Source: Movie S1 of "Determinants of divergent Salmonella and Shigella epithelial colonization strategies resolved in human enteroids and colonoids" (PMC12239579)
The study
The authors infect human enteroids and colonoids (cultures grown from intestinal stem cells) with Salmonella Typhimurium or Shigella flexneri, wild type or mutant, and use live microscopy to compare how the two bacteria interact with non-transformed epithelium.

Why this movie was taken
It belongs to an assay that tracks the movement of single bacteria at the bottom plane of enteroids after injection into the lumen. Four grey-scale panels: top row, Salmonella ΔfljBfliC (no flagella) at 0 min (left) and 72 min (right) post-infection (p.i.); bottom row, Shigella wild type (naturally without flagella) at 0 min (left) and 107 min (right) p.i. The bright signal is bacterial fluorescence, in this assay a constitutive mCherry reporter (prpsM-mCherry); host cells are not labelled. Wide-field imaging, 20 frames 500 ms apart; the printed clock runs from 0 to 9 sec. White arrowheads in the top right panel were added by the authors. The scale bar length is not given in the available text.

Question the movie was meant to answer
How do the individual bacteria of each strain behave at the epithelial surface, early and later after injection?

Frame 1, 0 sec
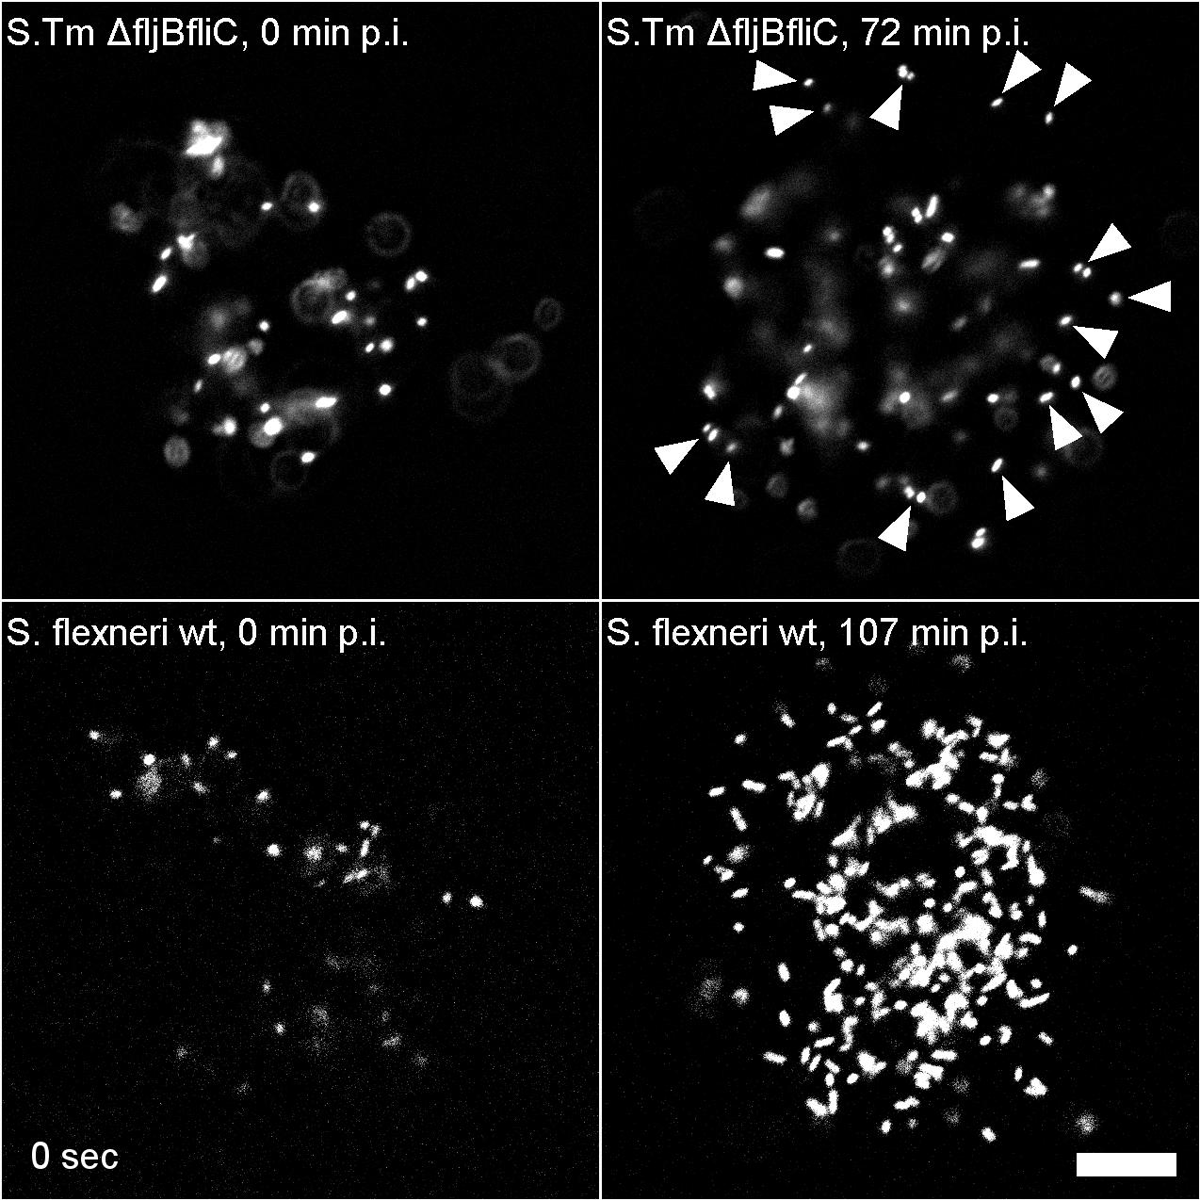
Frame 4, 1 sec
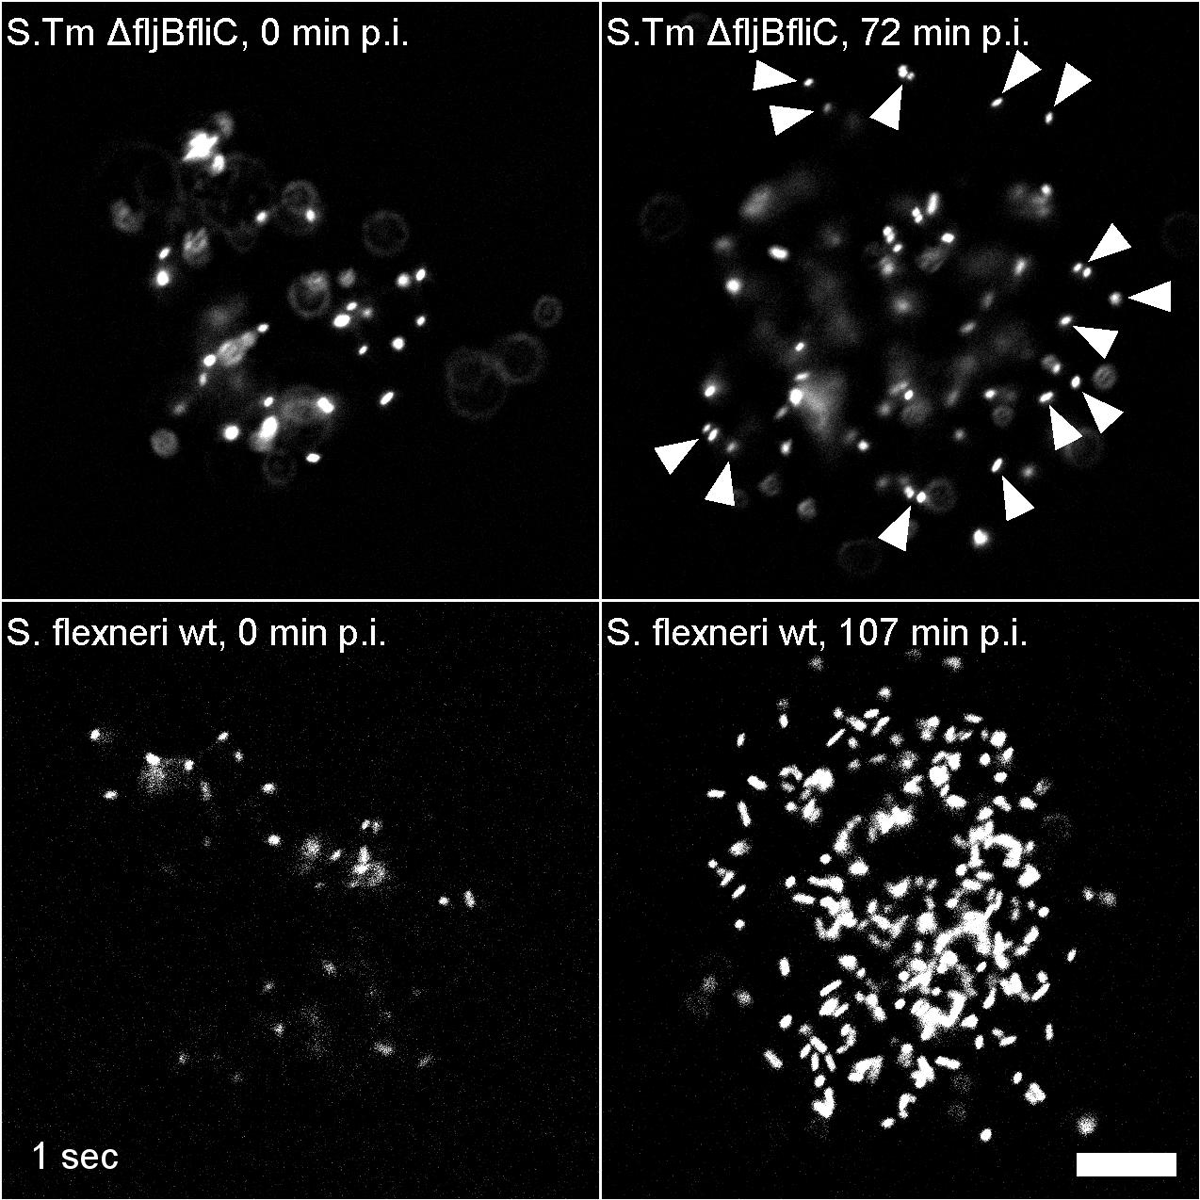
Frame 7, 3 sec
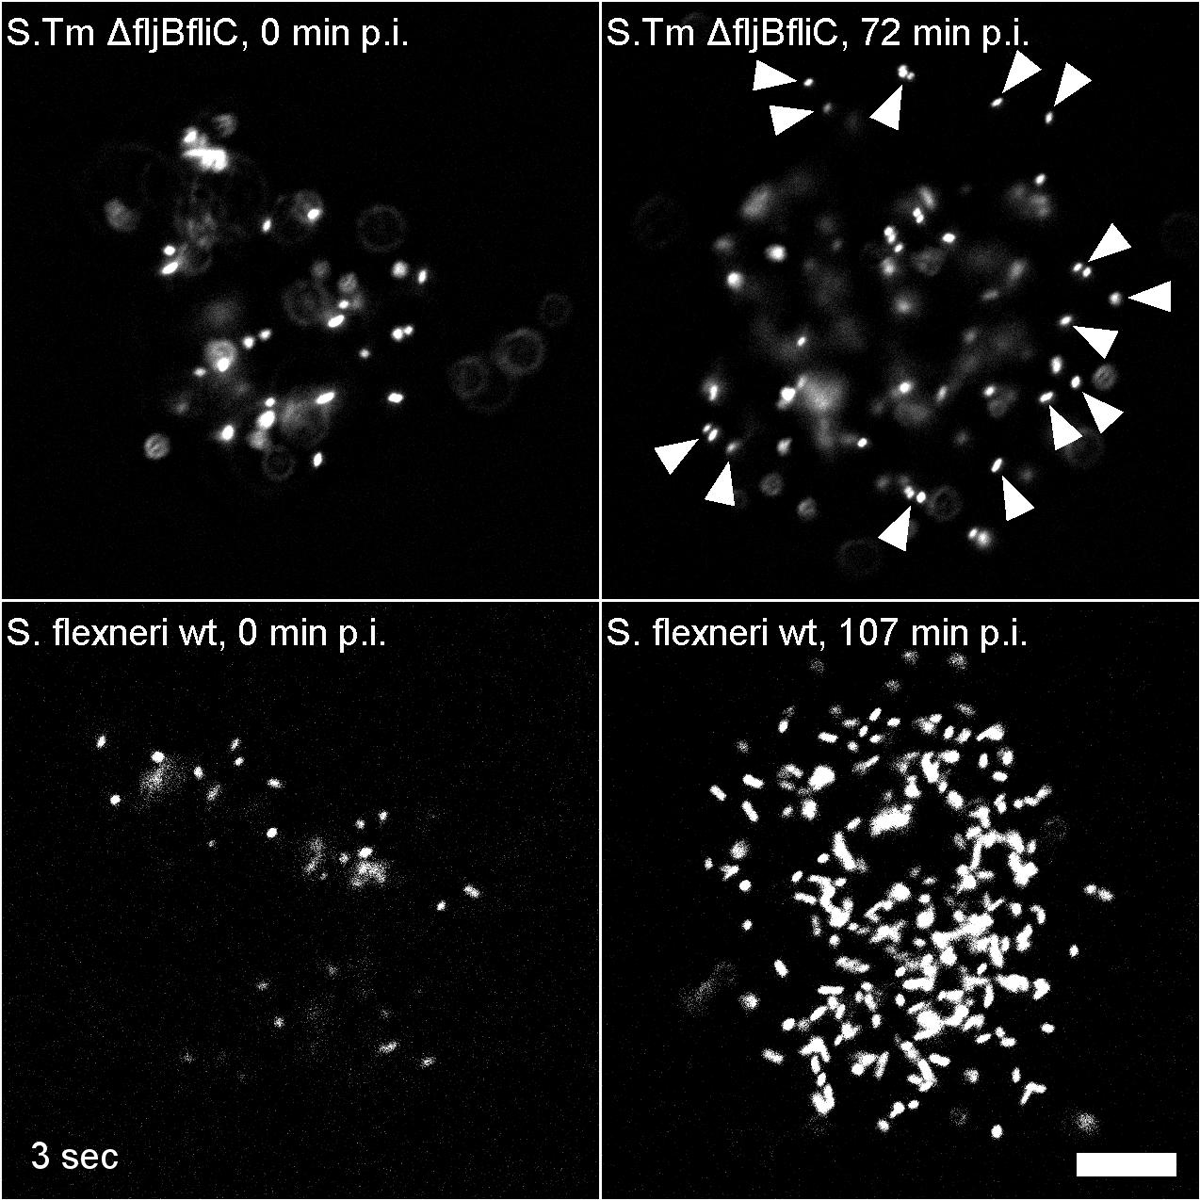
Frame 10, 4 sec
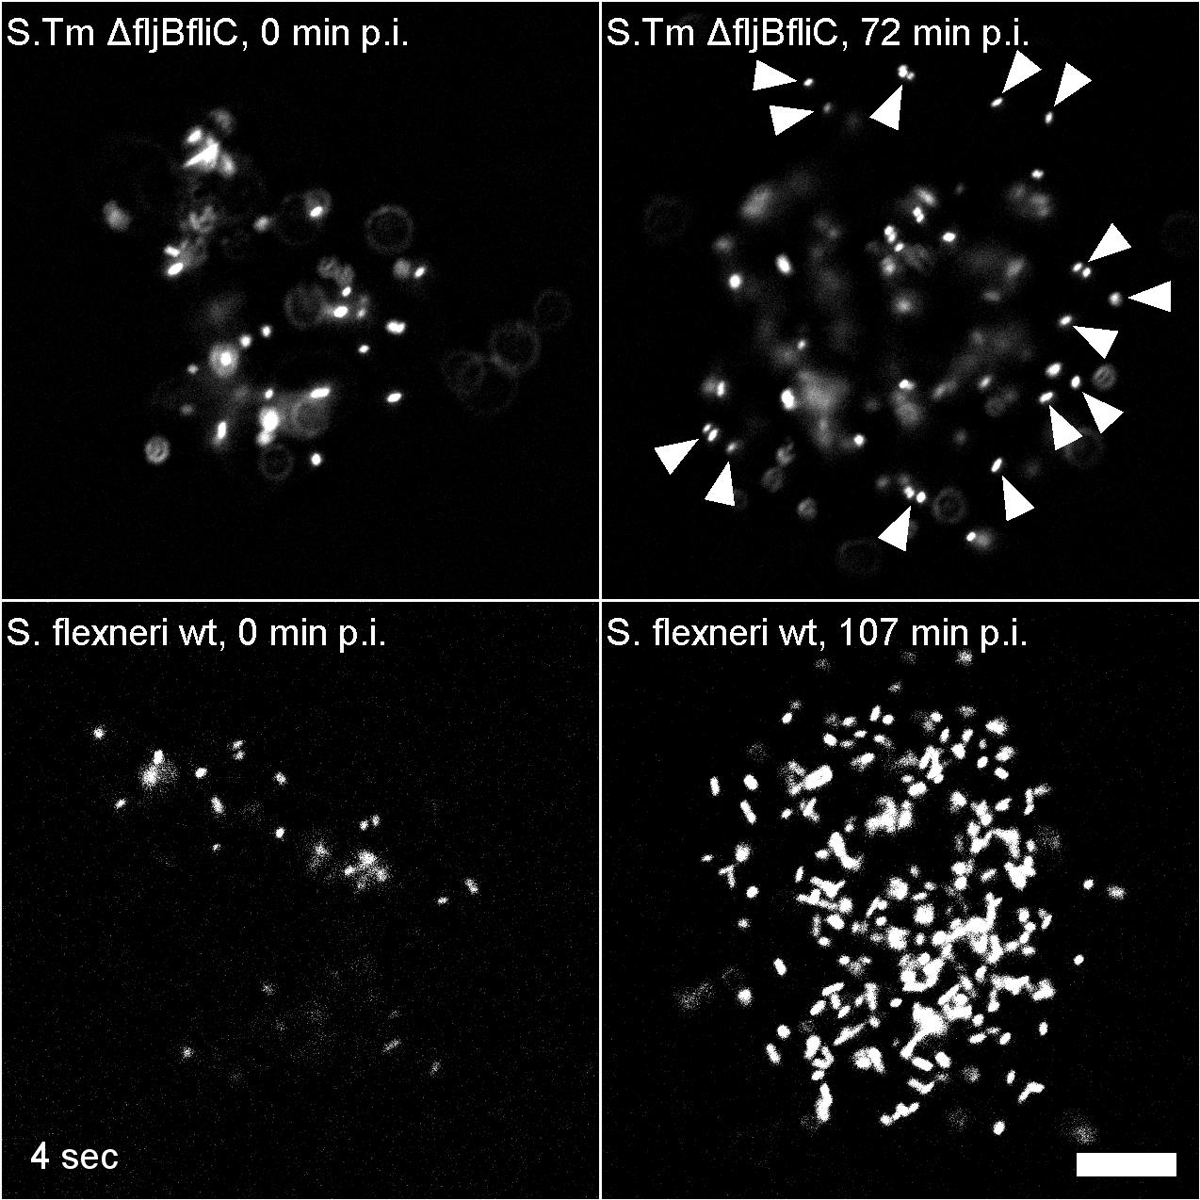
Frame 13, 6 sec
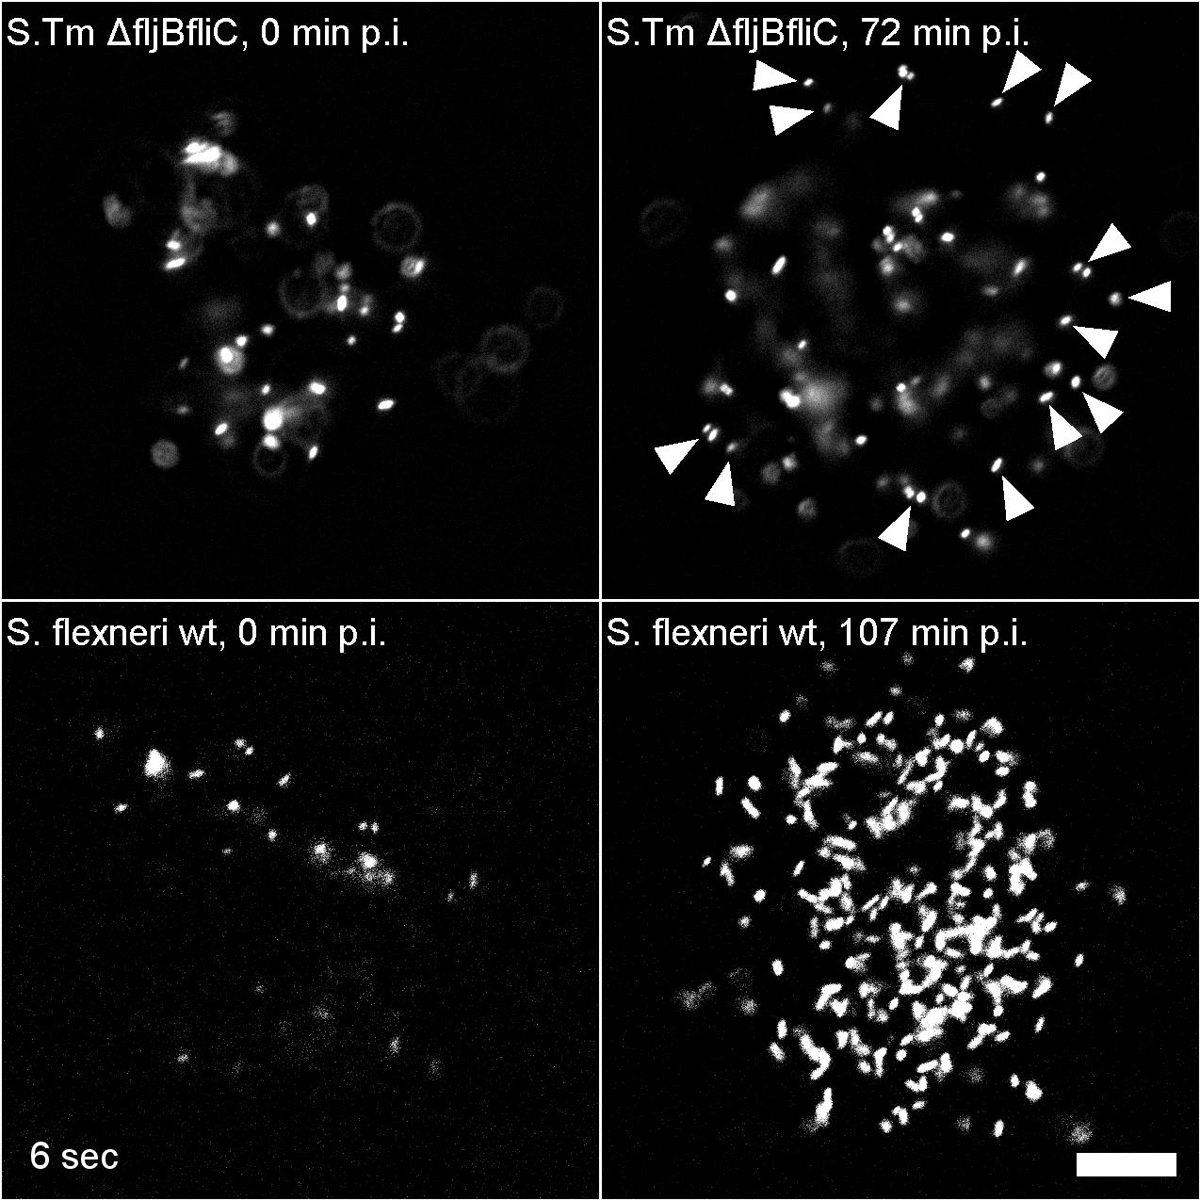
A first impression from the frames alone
Fixed non-flagellated Salmonella sit outside the pool of mobile bacteria, separated from it by a nearly empty band. Seen: five arrowheads along one edge mark small sharp rods that keep their place in every frame, with few mobile cells or haze between them and the central population. Inference: if these bacteria were only resting at the edge of the lumen, free cells should mingle with them. An empty band suggests that they sit on a rising side wall or within the epithelial layer, while free cells pool in the lumen. The band could therefore mark the thickness or slope of the epithelium. The sharp focus of these cells alongside the floor cells constrains how far up the wall they can be.

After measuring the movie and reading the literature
Stuck Salmonella held beyond the settled pool
On one side of one mini-gut, a few non-swimming Salmonella stay fixed beyond the pool of free bacteria settled at the bottom, most likely because they stuck to the sloping gut lining before they could sink.

The first reader saw that fixed bacteria along one edge of the 72 min Salmonella panel stand apart from the moving crowd. They do. All five arrowheaded objects there hold position to within 0.1 px over ten seconds, while movers step at 0.7-2.2 µm/s. The strip between, 62 by 7 µm, holds no object in 20 of 20 frames; an equal box in the crowd holds 9-13.

The pattern is narrow. Of twelve equal strips turned around the panel, only this one is empty. Elsewhere movers mingle with fixed cells, and at the left and bottom some lie beyond them. A faint blurred object also sits beside the top cells, 5.6 µm from one. Shuffling labels suggests that five fixed cells in a row at the outside is unusual (p=0.001-0.012), but I chose that test after seeing the pattern.

What is the strip? No z-stack or membrane label exists for this enteroid, so the answer is inferred. Fig 2A helps: its DIC image of this enteroid at this time puts the five objects inside the outline, over textured epithelium in focus. That speaks against leaked bacteria, and against the strip being the wall's thickness at the margin. It suits the other half of the reader's idea, a rising floor. In Movie S2, a z-stack at 60 min, 20% of the projected Salmonella signal lies beyond the bottom pool, against 2.3% for Shigella, one enteroid each. But the Salmonella signal thins out gradually there; the empty gap itself does not repeat.

The authors built an assay on this geometry: adherent bacteria should stay on the sides while others accumulate at the bottom. They report about 40% retention for this strain and 5% or less for Shigella and the SPI-4 mutant. Earlier work by the same group attributes bottom pooling of non-motile Salmonella to gravity. I therefore think that bound cells stayed on a slope and free cells settled lower, at about 75%. The main rival, at 15%, is uneven placement of few cells with no boundary at all.

Whether some top cells are already inside host cells cannot be told; the paper's own class is 'stably bound/invaded'. Surface attachment is favoured, because a T3SS-1 mutant also has a non-moving group (Fig S3B) and attached Salmonella linger before entry. That SiiE holds these particular cells is not tested in the movie.

The observation is sound, and its likely cause is already in the source paper. Only the strip goes unmentioned, and one side of one enteroid does not support a new claim.

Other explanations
1. Uneven placement of few cells, with no boundary behind the band: about 15%. For: 1 of 12 strips, one enteroid, no gap in Movie S2. Against: shuffled labels give p=0.001-0.012, post hoc. The cells may still be adherent under this rival.
2. Band is epithelial thickness, the top cells being inside the layer: about 7%. For: authors' class is 'stably bound/invaded'; no inside/outside label. Against: Fig 2A shows this area as face-on epithelium in the bottom plane, not the wall at the margin; a T3SS-1 mutant still gives non-moving cells (Fig S3B); <25% of attached Salmonella enter in the first hour on human layers; the intracellular reporter foci for this strain appear at 2-4 h, though that reporter also lags entry. Single top cells may be intracellular without changing the explanation of the band.
3. Leaked cells outside the enteroid: about 2%. Against: Fig 2A outline. A cell under the basal face would project to the same place, so not fully excluded.
4. Display threshold hides dim free cells: about 1%. Against: faint rings and haze show elsewhere in the panel.

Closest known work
Nearest: PMC12239579 (source, opened in passages): same enteroid, fixed and moving cells, side retention against bottom pooling. Left over: only the position of an empty strip on one side of one enteroid.
PMC7844539 (opened, passages): non-motile motA Salmonella pool at the enteroid bottom by gravity. Same pooling; the passages read do not map fixed against mobile cells.
PMC8805028 (opened, passages): stable, T3SS-1-independent lingering on human epithelial layers. Flat layer, no slope.
PMC6375660 (opened, passages): SiiE and MUC1 in apical entry, cell line. Adhesion, not geometry.
PMC6272769, PMC5466336: abstract openings only.

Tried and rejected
Concentric ring of fixed cells round a mobile pool: rejected, movers lie outside it at left and bottom. First band-intrusion measure returned 255 in every frame because it included arrowhead pixels; replaced by masked counts. Some 'ring' tracks in a check (ringBot, ringR) locked onto arrowheads or found nothing and are not used. Central sharp cells drift 0.8-1.4 px together and lie on debris in Fig 2A: not counted. Nearest-neighbour figures for other panels counted noise: discarded. Depth from focus: not usable.

